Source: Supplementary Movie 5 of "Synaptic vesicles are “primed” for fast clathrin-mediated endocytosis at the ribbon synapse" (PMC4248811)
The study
The authors use TIRF microscopy, which shows only a thin layer next to the surface membrane, on synaptic terminals of bipolar cells isolated from the retinae of adult transgenic zebrafish. They study vesicle fusion and retrieval, and the part clathrin plays.

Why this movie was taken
It is a close-up of one ribbon in a terminal expressing sypHy and ribeye-mCherry. Red is ribeye-mCherry, marking the synaptic ribbon (average radius about 200 nm). Green is the relative change in sypHy fluorescence; sypHy is a pH-sensitive vesicle reporter, dim inside acidic vesicles, bright when exposed to the outside medium, and dim again after retrieval and reacidification. A jet of high-potassium solution depolarizes the terminal (0.5 s in the matching figure); a white square at top left marks the stimulus. Playback is 2x real time; frame interval and scale are not stated for this movie. No drug is mentioned.

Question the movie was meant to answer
Does the sypHy signal change with depolarization, and if so when, where relative to the ribbon, and for how long?

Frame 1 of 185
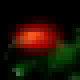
The synaptic ribbon, marked by ribeye-mCherry, is a protein scaffold that holds synaptic vesicles beside the active zone of this bipolar cell terminal. The ribbon gives a single compact spot, which TIRF shows only if it lies close to the surface membrane; at about 200 nm radius, the real structure is near the optical limit, so the spot's apparent outline is partly blur. In bipolar terminals generally, depolarization opens L-type calcium channels clustered near ribbons, and calcium triggers fusion of tethered vesicles. Fusion exposes the pH-sensitive part of sypHy, inside the acidic vesicle, to the neutral medium, so it brightens; endocytosis and reacidification by the proton pump quench it again. The high-potassium jet will test whether release occurs at the ribbon, and whether vesicle protein stays, spreads or is retrieved there.

The terminal is now unstimulated, as no stimulus marker is present. sypHy signal is weak and patchy, with a little over the ribbon, a patch at its flank and another farther away. Because the display shows relative change, these patches are probably baseline fluctuation, though spontaneous fusion or reporter already on the surface membrane could contribute. One frame cannot separate these, so the patches serve as the reference for any evoked rise.

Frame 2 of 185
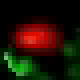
The terminal is still at rest, with no stimulus marker, yet its sypHy signal has already rearranged. Most of the weak signal over the ribbon has gone, the patch at one flank has dimmed, and a patch just off the ribbon's opposite side has become brighter and larger. The ribeye-mCherry image does not change at all, so it is probably a still reference and cannot tell whether the terminal has moved.

Gains in one place and losses in others within a single frame suggest baseline fluctuation rather than a release response. Spontaneous fusion could brighten one spot in this way, as could unquenched reporter on the surface or in an organelle entering the thin TIRF layer, but a real fusion event should persist or fade over several frames. Relative-change display also exaggerates noise where resting fluorescence is low. The practical lesson is that off-ribbon patches of this brightness can occur without depolarization, so an evoked signal will have to be stronger, time-locked to the jet, and sustained.

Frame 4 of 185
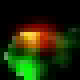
The terminal is exposing or bringing more unquenched sypHy near its surface before any marked depolarization. The patch beside the ribbon brightens first and spreads away from it, then partly draws in again while staying bright. sypHy then rises strongly over the ribbon half facing that patch, and weakly at the other flank. Because the ribeye-mCherry image appears to be a still reference, its steadiness says nothing about whether the membrane has shifted.

The patch has now lasted and grown over three frames, so my earlier reading of it as fluctuation between single frames is weaker. Spontaneous vesicle fusion is possible, since calcium channels can open occasionally at rest. An endosome holding neutral-pH sypHy, or surface membrane settling closer to the glass, would look similar, and temporal averaging could make noise persist. The newer ribbon signal matches where release is expected, but one frame of strong signal cannot establish fusion. With no stimulus marker yet, none of this can be called an evoked response, and it raises the baseline that the jet must exceed.

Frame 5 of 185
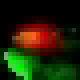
The resting terminal is losing the extra sypHy signal at its ribbon. The rise over one side has fallen by about half within one frame, leaving a clear remnant, and the faint signal at the ribbon's far flank has gone. A gain this short could be baseline flicker. It could also be a small spontaneous fusion, because sypHy need not be retrieved to leave the ribbon: in zebrafish bipolar terminals, released sypHy clears from the ribbon largely by sideways diffusion, with an average time constant of about 0.5 s [PMC6598641]. Without a frame interval, this single fall cannot separate the two.

The off-ribbon patch behaves differently: it stays bright, though its brightest part shifts slightly sideways. It is probably unquenched sypHy on the surface membrane or in a near-neutral endosome, although slow or time-averaged noise remains possible. A weak, diffuse signal also appears farther from the ribbon, within the range of earlier fluctuations. No stimulus marker is present yet, so depolarization remains untested.

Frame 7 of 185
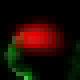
The resting terminal loses most of its excess sypHy signal at several sites almost together. The patch beside the ribbon dims only slightly at first, then drops within one frame to a thin rim and a small spot at its far end. A weak rise off the ribbon's opposite flank appears and disappears over the same interval, and the remaining one-sided signal on the ribbon shrinks to a trace.

Retrieval and reacidification of separate vesicles would not be expected to quench separate sites in step, so a shared cause is more likely. That could be a fluctuation in the relative-change signal or the membrane lifting slightly from the glass; the unchanging ribeye-mCherry image cannot exclude the second. This weakens my reading of the patch as stable surface or endosomal sypHy. With no stimulus marker yet, the terminal is for the moment close to a low baseline.

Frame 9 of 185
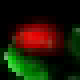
The terminal, still without a stimulus marker, regains the unquenched sypHy signal beside its ribbon, so the recent loss was not lasting retrieval. The signal returns first along the patch's outer edge, then spreads inward beneath the ribbon until it is broader, though not brighter, than before the drop. A weaker rise builds over the same two frames off the ribbon's opposite flank. Over the ribbon's centre, sypHy brightens weakly for a single frame and falls back, which is within resting flicker and no sign of sustained release.

The return to one place suggests a local cause, probably membrane moving closer to and farther from the glass, or low resting fluorescence that magnifies noise in the relative signal. Spontaneous fusion with spread of sypHy in the membrane remains possible, but the similar timing of the rise at a separate site does not favour it. Any evoked response must outlast these swings.

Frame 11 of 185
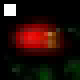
The depolarizing jet has begun, but the terminal shows no convincing release at this ribbon in the first two marked frames. As the stimulus marker appears, sypHy brightens across most of the ribbon, where calcium channels and tethered vesicles are expected, yet the rise is weaker than the strongest one at rest. By the next frame, with the marker still on, only the flank farther from the old patch stays bright. In the wider recording of this terminal, the other ribbons stay dark through both frames, so the brief rise here is probably resting flicker. High-potassium solution also needs time to arrive and depolarize the membrane. A small early fusion here remains possible.

The off-ribbon patch survives the first marked frame, then almost vanishes, so depolarization has not produced broad exposure of sypHy there. The jet may have shifted the membrane slightly, or the resting fluctuation may have continued. Persistence at the ribbon is now the key test.

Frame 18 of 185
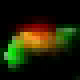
The terminal now shows a sypHy rise at the ribbon that fits depolarization-evoked vesicle fusion. The reporter brightens across the ribbon in the last, half-bright frame of the stimulus marker, then peaks in the next frame over the ribbon's centre and the flank away from the old patch. In the wider recording of this terminal, other ribbons begin to brighten in these same frames, so the timing belongs to the stimulus and not to flicker at one site. If the marker's two and a half frames are the 0.5 s jet, each frame lasts about 0.2 s, and release becomes visible about 0.4 s after the jet starts.

The ribbon signal then falls partway, without disappearing, as weaker sypHy appears just off the ribbon. Fused vesicle protein may be spreading through the surface membrane, but the patchy pattern does not trace that movement. Over the last two frames, sypHy rises again across the ribbon, and its brightest signal builds at the flank facing the old patch. Retrieval and reacidification alone cannot explain this second gain. Delayed fusion driven by residual calcium is plausible, with some release beside the ribbon. Caution is needed at that flank because the resting signal already fluctuated there, and membrane movement toward the glass could also brighten it.

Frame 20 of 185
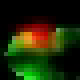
The terminal redistributes exposed sypHy around its ribbon: the centre dims while more appears away from it, which fits released vesicle protein leaving the release site through the surface membrane. The central signal drops by more than half within one frame, as weak, diffuse sypHy appears in membrane that was dark beside the ribbon, then partly returns in the next. The flank facing the old patch stays bright on the ribbon itself, while the membrane just outside it dims and a strong new patch forms farther out at the edge of the view.

Simple diffusion should dilute sypHy as it spreads, so it does not explain a distant patch brighter than the membrane between. Fusion away from the ribbon, or clustering of vesicle protein before retrieval, could do so, but the patch has lasted only one frame and could be membrane movement or flicker. Signal persists on the ribbon, so recovery is incomplete.

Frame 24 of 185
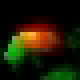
The terminal still has sypHy exposed at its ribbon after the jet, so vesicle protein has not been fully retrieved and reacidified there. The flank facing the old patch dims briefly, then brightens and extends outward along the ribbon's edge. Weaker sypHy remains over the centre for three frames, and strengthens on that same side in the last frame. Lingering surface vesicle protein, perhaps topped up by delayed fusion, would explain this, but the ups and downs cannot separate the two. Other ribbons in the wider recording of this terminal also stay bright now, which favours a lasting response to the jet over chance flicker.

The distant patch nearly vanishes in one frame, too quickly to support clustering before retrieval. sypHy then forms a thin arc from the flank toward that area, which mostly breaks up as a weaker patch appears elsewhere. The arc could be sypHy spreading in the membrane, but it probably follows the edge of the terminal's contact with the glass, where small membrane movements produce large relative changes.

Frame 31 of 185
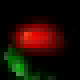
The terminal now clears most of the exposed sypHy from its ribbon, the first loss there since the jet to progress over several frames. After one last strong rise at the flank facing the old patch, signal leaves the ribbon's far half. It widens back over the centre for one frame, then shrinks toward the flank and fades until only a trace remains over the ribbon. If the jet lasted 0.5 s, this trace is reached about 4 s after it began. sypHy stays exposed just beyond the flank, and as the ribbon clears, its brightest spot appears farther out.

This order fits vesicle protein leaving the release site sideways through the surface membrane, perhaps toward a retrieval zone beside the ribbon. Retrieval and reacidification at the ribbon itself could also dim it, with the outer spot arising separately. That spot lies on the side that fluctuated at rest, and it strengthens only in the last two frames, so transfer is not proven. Another off-ribbon patch comes and goes and remains flicker. The ribbon must now stay dark to count as recovered.

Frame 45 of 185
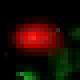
The terminal has lost the sustained sypHy rise at its ribbon, but what remains is intermittent rather than steadily retrieved. Signal returns over the half facing the old patch, falls, and returns twice more, with an almost signal-free moment between the last two rises and only a trace at the end. Retrieved vesicle protein would stay quenched, so my last note's clearing was not final recovery. Occasional delayed or spontaneous fusion could produce these returns, but brief flicker over the ribbon also occurred before the jet.

The patch beyond that flank first strengthens together with the ribbon, then loses most of its signal in a single frame while the ribbon stays bright, and a weak arc lingers before nearly disappearing. That shared rise weakens the idea that the ribbon emptied into it. A collapse within one frame is too abrupt for gradual reacidification and fits membrane moving at the edge of the terminal's contact with the glass better; the slow fading of the weak arc could be dispersal or reacidification. The last ribbon rise occurs while this neighbouring area is dark, so spillover from the patch cannot explain it. sypHy then appears farther out and off the opposite flank, too briefly to establish new fusion or protein transfer.

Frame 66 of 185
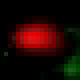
The terminal's ribbon is now as dark as, or darker than, it was before the jet. Weak sypHy signal flickers over one side and later the centre, but the ribbon is almost free of it between those flickers and through the last frames, whereas at rest it was seldom this quiet. Quenching after retrieval and reacidification, or loss of sypHy by spread through the membrane, would end the evoked rise; dimming alone cannot separate them. A level below the resting one also suggests some bleaching, or membrane a little farther from the glass.

The membrane beside the ribbon behaves differently. The scattered off-ribbon signal first brightens broadly off one flank for a frame and nearly disappears, then sypHy rises at the edge of the view, extends inward until a strong patch touches the ribbon's corner, and fades while drawing back outward. The ribbon shows only a weak central flicker before the peak, so this patch is unlikely to be protein freshly released there, which weakens my frame 31 suggestion of sideways transfer. Delayed fusion away from the ribbon is possible, but the inward and outward shift probably fits membrane moving against the glass, or a mobile endosome holding neutral-pH sypHy, better.

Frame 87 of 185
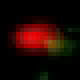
The terminal's ribbon remains mostly recovered, while unquenched sypHy keeps appearing and vanishing in the surrounding membrane. The patch that was drawing outward brightens again and then nearly disappears, so its earlier fading was not lasting retrieval. sypHy next brightens at the edge of the view alongside the ribbon, and briefly becomes a broad, intense patch there before dropping to remnants.

Fusion outside ribbons is known in bipolar terminals, and delayed release could contribute. However, such wide swings at changing sites, long after the jet, look more like membrane shifting against the glass, a mobile near-neutral endosome, or noise magnified by low resting fluorescence.

The ribbon gains weak sypHy on one flank during the broad patch and loses most of it. Its strongest rise of this interval then covers the centre and that flank for a single frame, just as the neighbouring patch fades, and soon sinks back. Later it brightens at the corner nearest the old outward patch while the surrounding membrane is largely dark, so spillover is unlikely. Small late fusions are possible, but rises this weak and brief resemble earlier flicker and do not show renewed release.

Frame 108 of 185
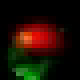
The terminal first settles back near rest, then exposes or brings more unquenched sypHy near its surface, with no new stimulus marker. The corner signal from my last note disappears, a weak ribbon-wide rise lasts one frame, and traces return on that flank and go again, leaving the ribbon almost free of sypHy. That supports flicker there rather than renewed release.

The ribbon then flickers in changing places: first one flank, next the centre and the other flank, then the first flank again, with dark frames between, while a faint patch in the membrane to one side comes and goes. In the last frame both brighten abruptly together: the ribbon signal is now on the opposite flank, the patch is much brighter, and a weak bridge lies between them. Neither builds up steadily, since both areas were almost dark one frame earlier. Spontaneous fusion at the ribbon is possible, but spread from there would not readily make the distant patch the brighter of the two. Their shared onset probably fits membrane settling closer to the glass better, though separate fusions or an endosome holding neutral-pH sypHy could contribute. Whether the ribbon signal persists will show if this is more than another resting swing.

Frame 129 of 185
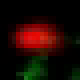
The terminal does not hold the sypHy rise from my last note, so that rise was a passing swing. The ribbon's signal spreads from the flank over the centre, lasts three frames and drops, whereas the neighbouring patch widens once more before vanishing. This staggered loss weakens my idea that one shared membrane movement produced both.

After a nearly dark period, sypHy rises moderately across the ribbon for two frames together with a patch farther out. Strong signal then shifts within one frame to the ribbon's other flank and the membrane touching it, leaving the first flank dark. No stimulus marker is present. A late spontaneous fusion at the ribbon's edge is plausible, since this is stronger than most recent flicker there. It falls in the next frame, though signal returns over the centre once more before only a weak remnant is left. The outer patch dims meanwhile, then recovers, and a faint band of sypHy joins it to the ribbon. That band could be vesicle protein spreading through the membrane, but the outer patch was already bright alongside the ribbon signal, so it need not have come from there. Membrane movement against the glass, or a mobile near-neutral endosome, also remains possible. The ribbon shows no sustained second response.

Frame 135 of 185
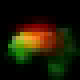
The terminal now exposes or brings near its surface a strong pool of unquenched sypHy at the ribbon, with no stimulus marker. The ribbon first stays almost free of signal; then sypHy rises within one frame across much of it, most strongly at the flank opposite the one that held the last remnant. The centre weakens in the next frame, then brightens again as the flank signal grows and extends into the adjoining membrane.

The abrupt onset and local outward extension fit late spontaneous fusion at the ribbon's edge. However, spread from a single fusion should dim its source, so the regrowth would need further fusion, or membrane settling toward the glass. Off-ribbon patches rise in the same frame, favouring a shared cause, but they then fade or shift while the flank strengthens. Three frames are too few to call it a second response.

The faint link in my last note broke up at once and only partly returned, so it was probably flicker rather than spreading vesicle protein.

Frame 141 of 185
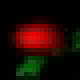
The terminal does not sustain the late sypHy rise at its ribbon, so this was a passing swing and not a second response. Most of the signal vanishes in one frame, leaving a weak remnant on the same flank. The opposite flank brightens moderately for a single frame, and the ribbon is then almost free of sypHy. Loss this abrupt, after three frames of signal, contrasts with the stepwise clearing after the jet and is hard to attribute to retrieval and reacidification.

As the ribbon darkens, sypHy appears in previously dark membrane just beyond the flank that had extended outward. That order fits vesicle protein spreading sideways after a late spontaneous fusion. However, the patch fades almost completely, then regrows over two frames beside a dark ribbon, so the ribbon is an unlikely source for the regrowth. Membrane moving against the glass or a mobile near-neutral endosome probably fits better, though separate fusion off the ribbon, or noise, remains possible.

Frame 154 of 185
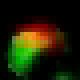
The terminal again exposes, or brings near its surface, a large pool of unquenched sypHy at its ribbon, with no stimulus marker. The patch beside the ribbon first disappears abruptly, and the ribbon stays almost free of signal apart from weak flicker, while sypHy brightens for a time off its opposite side. sypHy then returns within one frame over the ribbon's centre and, more strongly, in the membrane where the lost patch had been, with a sharp outer rim. That patch fades over the next two frames while signal strengthens off the opposite flank. In the last frame the pattern swings back: strong signal covers the centre, the first flank and the adjoining membrane, and the opposite side largely fades.

Late spontaneous fusion near that flank is plausible, and weak signal stays on the ribbon between the two bright phases. However, vesicle protein spreading from one fusion should dilute steadily, not leave the neighbouring membrane and return to it more strongly. A second fusion could explain this. So could membrane rocking against the glass at the edge of the terminal's contact, or a near-neutral endosome returning, which would also account for the same place. Clustering before retrieval is possible but unsupported until the signal persists. The strong phase is too new to count as a second response.

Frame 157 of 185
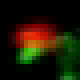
The terminal is losing the exposed sypHy from its ribbon stepwise, with no stimulus marker. Signal leaves the ribbon's outer flank within one frame and most of its centre by the next, leaving a moderate band along the edge that meets the bright patch. The patch holds for two more frames, then shrinks toward that edge and dims. Spread through the membrane should push its boundary outward, so this retreat fits reacidification or membrane lifting from the glass better. Clustering before retrieval might also draw the signal inward, but the patch does not become more concentrated.

sypHy meanwhile brightens the opposite flank for one frame, and the membrane beyond it then glows more widely as the flank fades. That order fits a small late fusion with sideways spread. However, that membrane was already brightening alongside the flank, and its strongest spot lies far from the ribbon, so a separate source or membrane movement remains likely. The ribbon shows no sustained second response so far.

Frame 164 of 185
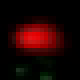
The terminal clears nearly all the exposed sypHy from its ribbon, so the late strong phase did not become a sustained second response. The bright patch at the ribbon's edge collapses within one frame. Weak signal then returns there twice, which weakens my last note's suggestion of reacidification, because quenched vesicle protein should stay dim.

While that patch is low, sypHy shifts across the ribbon toward the opposite flank. That flank then brightens together with a broad area of surrounding membrane, and most of this is soon lost. Such a widespread swing probably reflects membrane moving against the glass or a shared fluctuation in the relative signal, though a small late fusion at that flank is possible.

As the ribbon fades, sypHy rises in membrane farther out, lasts two frames and drops to traces. The order resembles sideways spread, but this outer patch is brighter than the ribbon edge before it, so dilution by diffusion cannot explain it. Separate fusion or a mobile near-neutral endosome could.

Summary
In bipolar terminals generally, depolarization opens calcium channels near ribbons, and calcium triggers fusion of tethered vesicles. Fusion exposes sypHy to neutral medium; retrieval and reacidification quench it again. Here the resting terminal already fluctuated: sypHy flickered over the ribbon, strongly at frame 4, and a patch came and went beside it (frames 2–10). The jet marker spans frames 10–12, the last half-bright; if that is the 0.5 s jet, a frame is about 0.2 s. A brief ribbon rise at frame 10 was probably flicker. sypHy then rose across the ribbon at frame 12, peaked at frame 13, and stayed raised and uneven to frame 29, leaving a trace at frame 31. Brief returns followed to about frame 44, and the ribbon was then mostly darker than before the jet. Unstimulated swings came later, with strong ribbon signal at frames 133–135, 151–159 and 167–168; the last was nearly as bright as the evoked peak and gone by frame 170. The ribbon was dark at the end. The ribeye-mCherry image is probably a still reference, so it cannot report movement.

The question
Yes, with limits. sypHy rose over the ribbon from about 0.4 s after the jet began, peaked at about 0.6 s, stayed raised for about 3.6 s (frames 12–29), and was nearly cleared at about 4 s, with small returns to about 7 s. These times assume the 0.5 s jet. Brightness alone does not mark the response, because late swings nearly matched it; persistence does, since no other ribbon rise lasted more than about 9 frames. The wider recording of the same terminal (Supplementary Movie 4) supports an evoked response: its other ribbons were dark through frame 11 and rose from frame 12, and off-ribbon membrane across the terminal also brightened from frame 12–13 and returned to rest by about frame 45. In the close-up alone, the patches around the ribbon are not clearly tied to the jet, and no sideways transfer is established. The timing and place fit evoked fusion at the ribbon, with exposed sypHy also appearing away from it by spread or by fusion there. In other work on zebrafish bipolar terminals, released sypHy left the ribbon largely by diffusion, at about 0.5 s on average, while whole-terminal signal recovered with a time constant of about 4 s [PMC6598641]. The longer rise here would therefore need continued release, slow clearance, or both.

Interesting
First, the ribbon lost signal from one half before the other (frames 25–31), with sypHy remaining beyond the last flank. This could mean that vesicle protein leaves toward a retrieval zone beside the ribbon. My confidence is low, because that area also brightened at rest and lies at the edge of the terminal's contact with the glass. Averaging many ribbons aligned to the jet, while imaging labelled clathrin, would test it.

Second, strong sypHy returned at the ribbon long after the jet (frames 133–135, 151–159 and 167–168). The terminal's other ribbons showed no matching large rise, so a movement of the whole terminal is unlikely; spontaneous fusion or local membrane movement at this edge remain. Removing external calcium, buffering internal calcium and simultaneous calcium imaging could separate calcium-driven release from other causes.

Third, signal beside the ribbon repeatedly returned to the same area (frames 9, 31, 112, 154, 167). I am fairly confident of the recurrence, but not its cause: membrane movement, a near-neutral endosome or fusion away from the ribbon. A pH-insensitive membrane marker would reveal movement, and brief external acid would quench only surface sypHy.

